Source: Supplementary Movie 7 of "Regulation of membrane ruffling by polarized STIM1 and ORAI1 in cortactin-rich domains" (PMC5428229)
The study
The authors ask what STIM1, a calcium sensor of the endoplasmic reticulum, and ORAI1, a plasma membrane calcium channel, do in membrane ruffling and cell migration. They use cultured cells, a calcium-entry inhibitor, and human U2OS osteosarcoma cells in which either gene was knocked out by CRISPR/Cas9.

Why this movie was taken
It is the add-back test for the ORAI1 knockout. ORAI1-knockout U2OS cells were transiently transfected with ORAI1-mCherry and GFP-cortactin, and mCherry-positive cells were chosen for filming. Only GFP fluorescence is shown, in a single greyscale panel; brighter means more GFP-cortactin signal. Cortactin is a regulator of the actin cytoskeleton, used here as a marker to follow membrane ruffling. Live wide-field epifluorescence at 37 °C, in L-15 medium with 10% serum, one image every 3 s for 10 min. No clock or scale bar is visible in the supplied frames.

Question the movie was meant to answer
How do the cell edge and the cortactin signal behave over time in an ORAI1-knockout cell that has been given ORAI1-mCherry?

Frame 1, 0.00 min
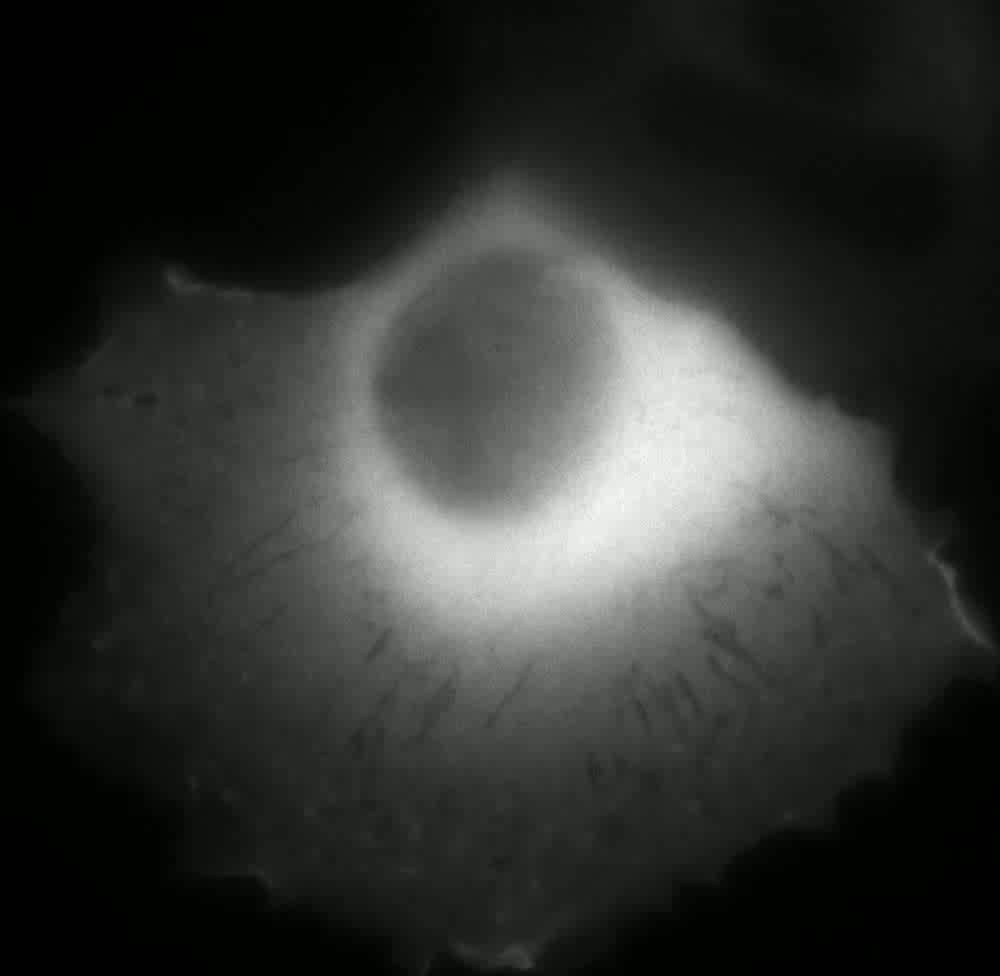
This U2OS cell lacks its own ORAI1 and has been given ORAI1-mCherry, so the movie asks what its edge does once the channel is back. Normally, STIM1 senses falling calcium in the endoplasmic reticulum and opens ORAI1 in the plasma membrane, letting calcium in. At the edge, Arp2/3 builds branched actin that pushes the membrane out. Cortactin binds and stabilises those branches, so its local enrichment marks likely sites of protrusion or ruffling.

The cell is spread and looks polarised: its nucleus sits near one smooth margin, with a broad, thin lamella fanning out on the other side. Most GFP-cortactin appears cytosolic. It is largely excluded from the nucleus and strongest beside it, where wide-field imaging sums the signal through the thickest cytoplasm, so that brightness need not mean recruitment. The dark, roughly radial streaks in the lamella are probably mitochondria or other organelles displacing cytosol.

Cortactin is concentrated in only a few short stretches of the margin, mainly at projecting corners and the far tip of the lamella, suggesting that branched actin is locally organised rather than continuous around the edge. One frame cannot show whether these sites are ruffling, nor whether any activity depends on ORAI1.

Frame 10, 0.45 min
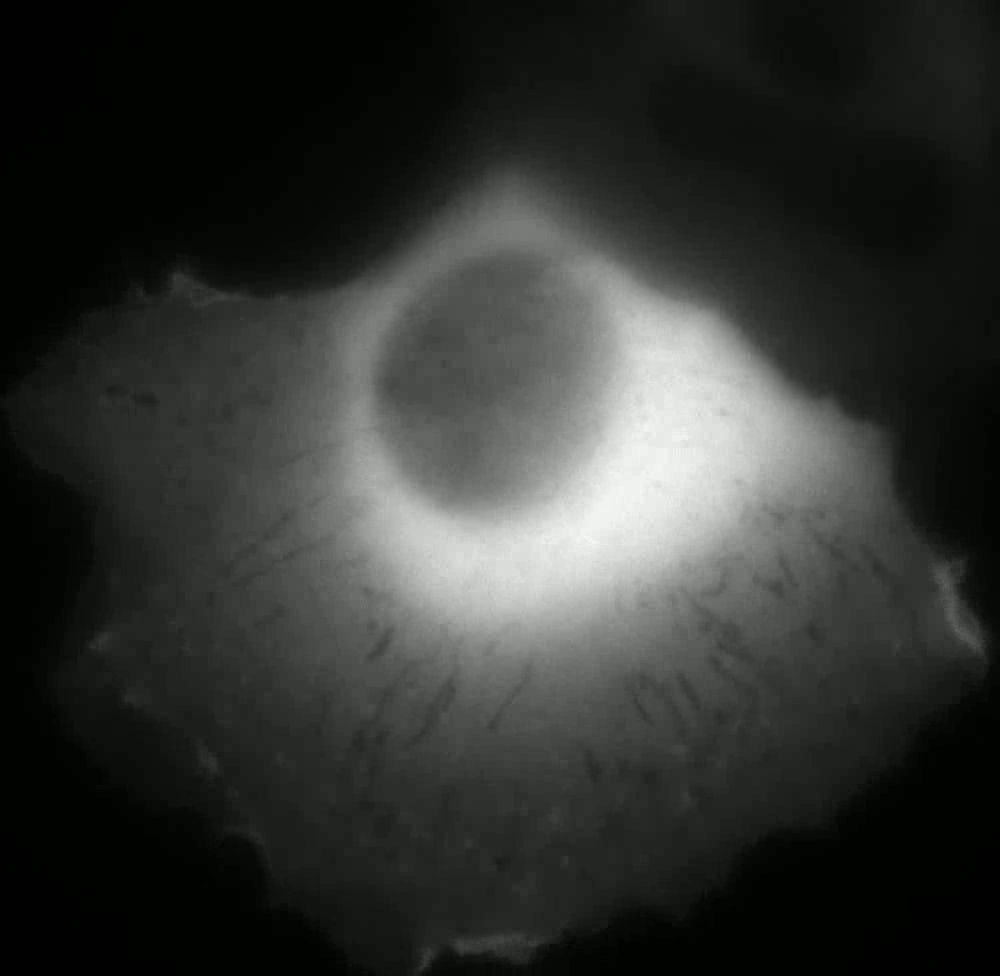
The edge is now visibly dynamic: within half a minute the cell extends some stretches of margin and folds or withdraws others, while the nucleus and perinuclear cytoplasm stay essentially in place. The lobe beside the nucleus fills out from a pointed, concave outline into a rounded sheet, mostly in the later part of the interval, as expected if Arp2/3-driven branched actin pushes membrane forward between anchored points.

At the corner opposite this lobe, the thin cortactin line broadens into a ragged band, which looks like an upturned ruffle. Along the lamella below the growing lobe, cortactin-rich patches now form a broken line partly set back from a dim outer rim, while the margin nearer the far tip has pulled inward. This suggests that poorly anchored protrusion is folding back. Overlapping membrane can also brighten a ruffle in wide-field, so not all of this need be cortactin recruitment.

The restored cell can therefore ruffle, but ORAI1's contribution can only be judged against knockout cells.

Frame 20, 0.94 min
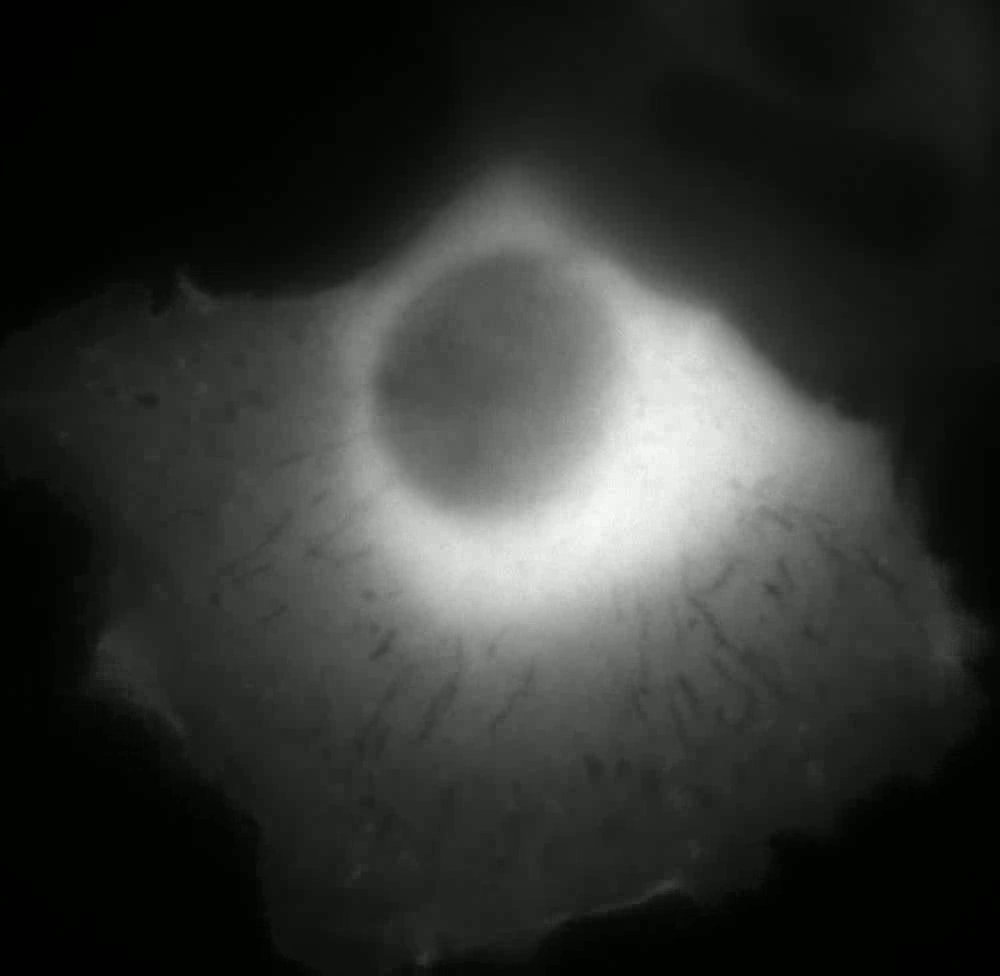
The cell keeps recycling its ruffles: cortactin-rich sites last only tens of seconds, then fade while others form nearby, suggesting rapid branched-actin turnover. The upturned ruffle at the corner opposite the growing lobe loses its sharp line, blurs into a broad patch and is faint by the end, as a dim veil of membrane spreads along the neighbouring margin toward the nucleus. The ruffle has probably collapsed or flattened, although lifting out of focus would also dim it.

Below the lobe, the dim rim withdraws to about the line of cortactin patches, which becomes a brighter, thicker band at the edge. This supports the earlier idea of a poorly anchored sheet folding back, though folded membrane would brighten it too. The lobe itself keeps advancing, out of view. At the far tip, the old cortactin line fades. Next to it, toward the opposite corner, the lamella pushes out a thin, cortactin-poor sheet until about 0.5 to 0.7 min, and a new cortactin line brightens along that edge only as the sheet draws back. The stretch just beyond is still advancing until about 0.9 min, so protrusion passes along the edge and cortactin appears behind it, on the retracting part.

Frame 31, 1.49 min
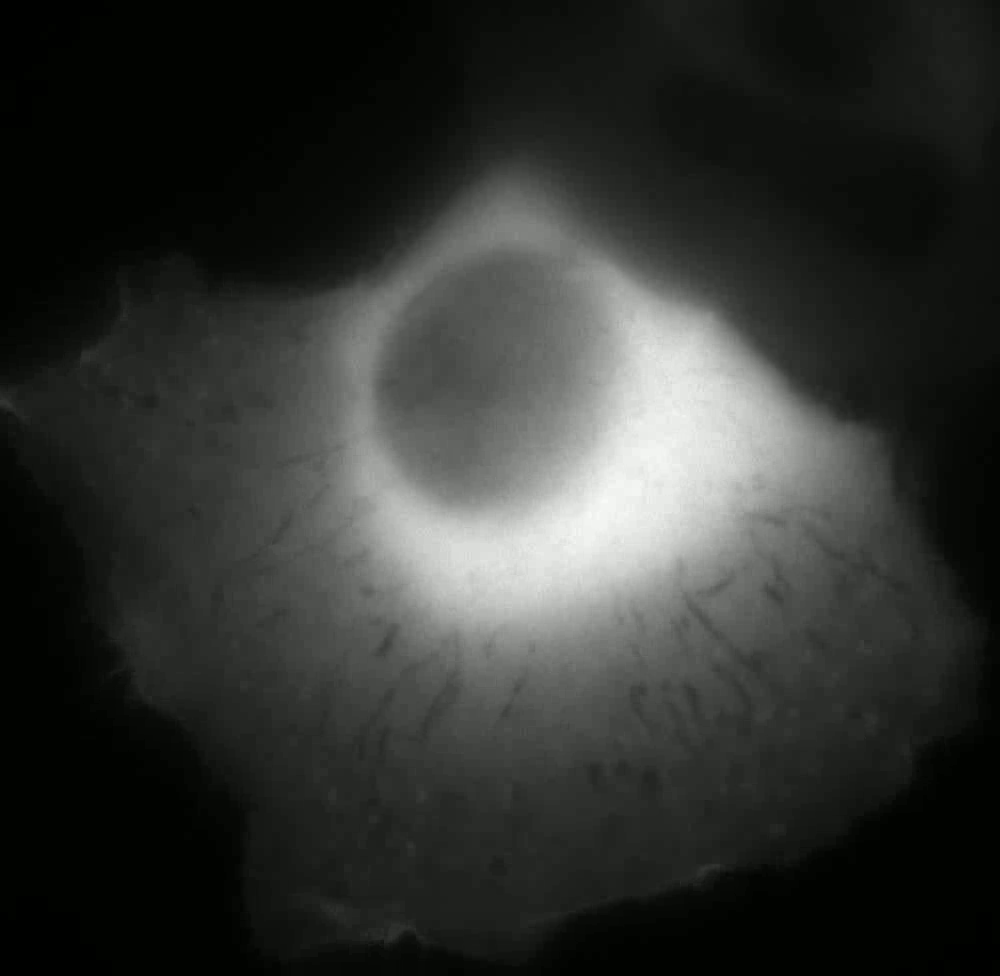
The lobe beside the nucleus now switches from advance to withdrawal, so protrusion here is a short-lived pulse. Its lower margin starts drawing in first, leaving a tapered tip with a cortactin-rich line from about 1.2 min. Over the next 10 to 15 s, the upper margin pulls back to a row of cortactin spots that previously lay inside the lobe. That repeats the earlier sequence below the lobe and suggests the spots mark a firmer inner boundary, perhaps adhesions, though these are not labelled. Meanwhile a small new bud pushes out from the upper margin nearer the nucleus.

The thick ruffle below the lobe fades as its edge recedes, leaving short spikes that could be retraction fibres or filopodia. At the far tip, the cortactin line brightens, then fades by about 1.4 min as the neighbouring notched margin fills in and straightens; a separate arc forms farther along. Branched-actin assembly is probably relocating while the perinuclear cytoplasm stays put, so there is local edge turnover but no net migration yet.

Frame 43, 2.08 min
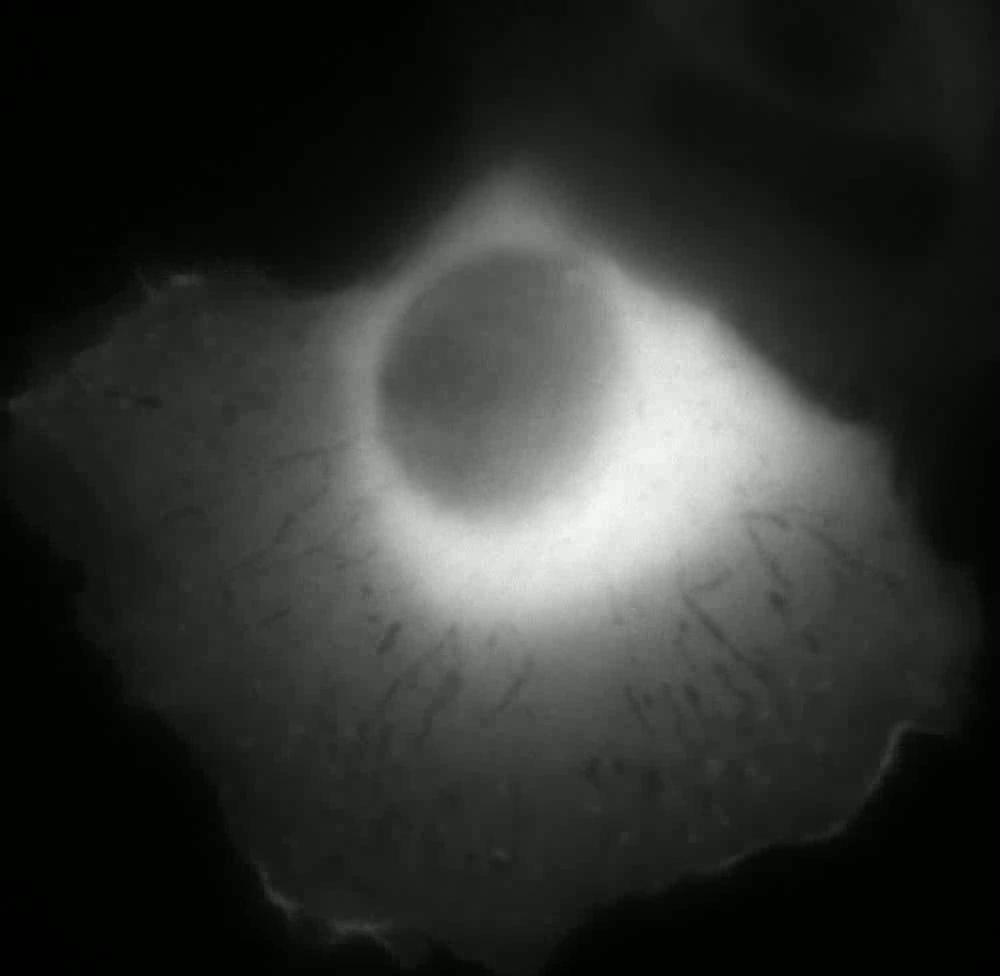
The cell briefly re-extends the lobe beside the nucleus, so its earlier withdrawal was one phase of a protrusion-retraction cycle. From about 1.6 min a dim, thin sheet spreads past the cortactin-marked inner boundary and fills the notch, reaching its furthest by about 1.8 to 1.9 min; by 2.08 min that upper sheet is already drawing back, while another pushes out along the lobe's lower margin. Cortactin stays bright at the old boundary while the sheet extends past it, then fades there after about 1.9 min as the sheet retreats. This fits a firm base from which new branched actin pushes for less than half a minute, though adhesions remain unlabelled. After 1.8 min the small bud draws back too, into a compact cortactin-rich patch, probably folding.

At the corner opposite the lobe, a cortactin line appears by 1.8 min and lengthens along the margin while that margin moves slightly inward. The lamella's far corner also withdraws to its cortactin line. Cortactin is therefore bright on several retracting edges and weak in the newest sheets, so here it probably marks ruffling or folding more than net advance; thicker folded membrane could contribute.

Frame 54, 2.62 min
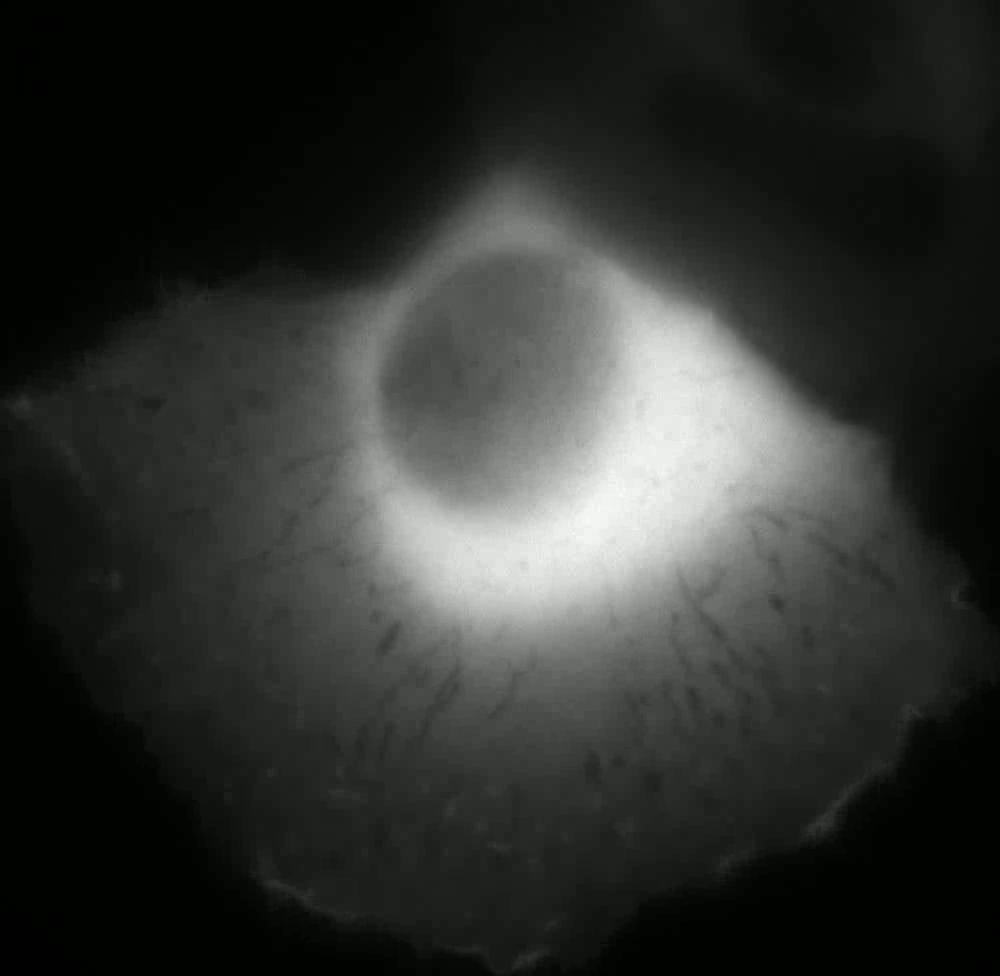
The cell is now in a protrusive phase along the side below the lobe: its scalloped margin fills out into a smoother, nearly straight edge, with much of the gain made by about 2.4 min. The advancing sheet is dim and has no continuous cortactin line at its front, supporting the idea that protrusion here can proceed without strong cortactin enrichment. Cortactin spots instead emerge behind the new edge from about 2.4 min, followed by a faint inner line near the lobe tip. They lie near the earlier margin, so they may mark a firmer base or the start of a ruffle on the upper surface.

The other side of the lobe moves the opposite way: its upper margin keeps withdrawing until about 2.4 min and ends as a shallow hollow, so one lobe advances and retracts at the same time on its two sides. The compact patch left by the small bud persists until about 2.4 min, then breaks up as the margin there also draws in. At the opposite corner, the cortactin line becomes patchier and thickens locally, probably by folding, while dim membrane beyond it pushes outward. The far tip also fills a notch and gains a short cortactin band. The nucleus still holds its place, so this remains edge remodelling.

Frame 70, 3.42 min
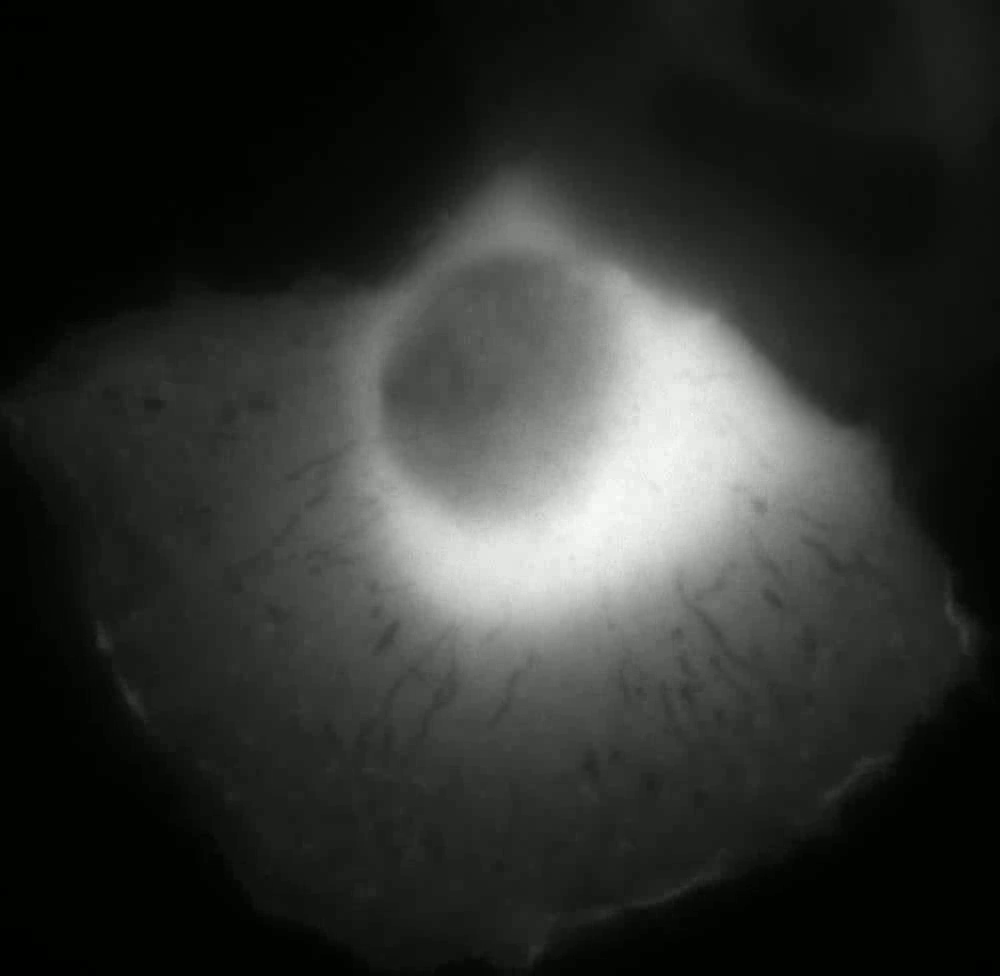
The cell now reverses along the side below the lobe: the dim sheet it had just extended withdraws, while the lobe's upper margin fills out from a shallow hollow into a rounded edge. Protrusion therefore keeps moving from one stretch of margin to another. The retracting edge lacks a clear cortactin line at first. Spots appear there by about 3.2 min and resolve into a short line by 3.4 min, close to where spots earlier sat behind the front. This again fits withdrawal to a firmer inner boundary, with cortactin gathering or membrane folding late in retraction.

The opposite corner also draws back, to a thickened cortactin band. At the far tip, the older cortactin line on the lobe side disappears by about 2.9 min as dim membrane fills out beyond it, while a longer thin line forms on the other side by 3.4 min. Many small cortactin spots in the lamella fade too, suggesting turnover of actin patches, though slight focus changes could contribute. The nucleus remains in place.

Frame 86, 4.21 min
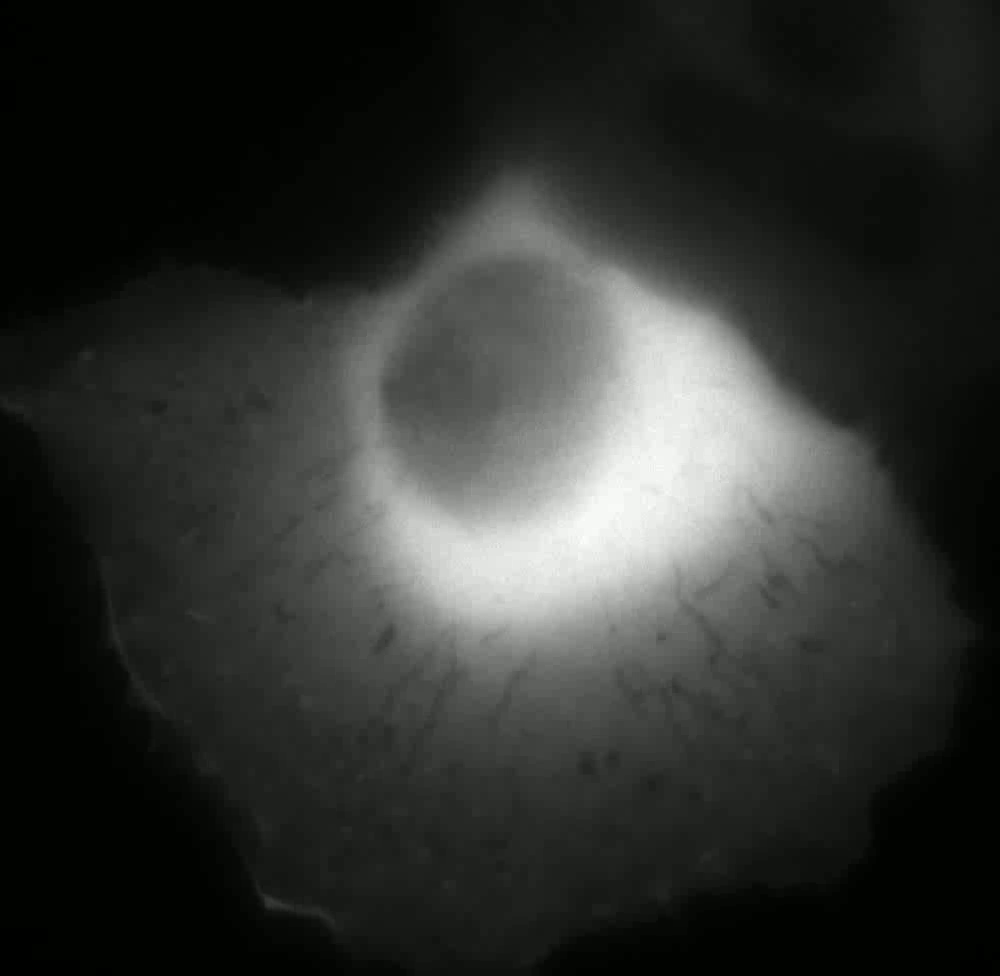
The cell now reverses roles on the two sides of the lamella: the side below the lobe keeps retracting, while the side between the far tip and the opposite corner swings into protrusion. Along the retracting side, the lobe's lower margin becomes concave, and the short cortactin line lengthens as the edge draws in. Nearer the far tip, the margin also pulls back, and a line appears at its corner by about 3.8 min and sharpens by 4.2 min. This again ties bright cortactin to withdrawal, with folding a possible contributor.

On the protruding side, the thin line near the far tip and the band at the opposite corner fade as dim membrane spreads past the old edge into a rounded, scalloped sheet. The lobe's upper margin also advances, mainly after 3.7 min, without a cortactin line at its front; a spot appears near its former edge.

Cortactin probably redistributes as ruffles dissolve into flat sheets, while the nucleus stays put.

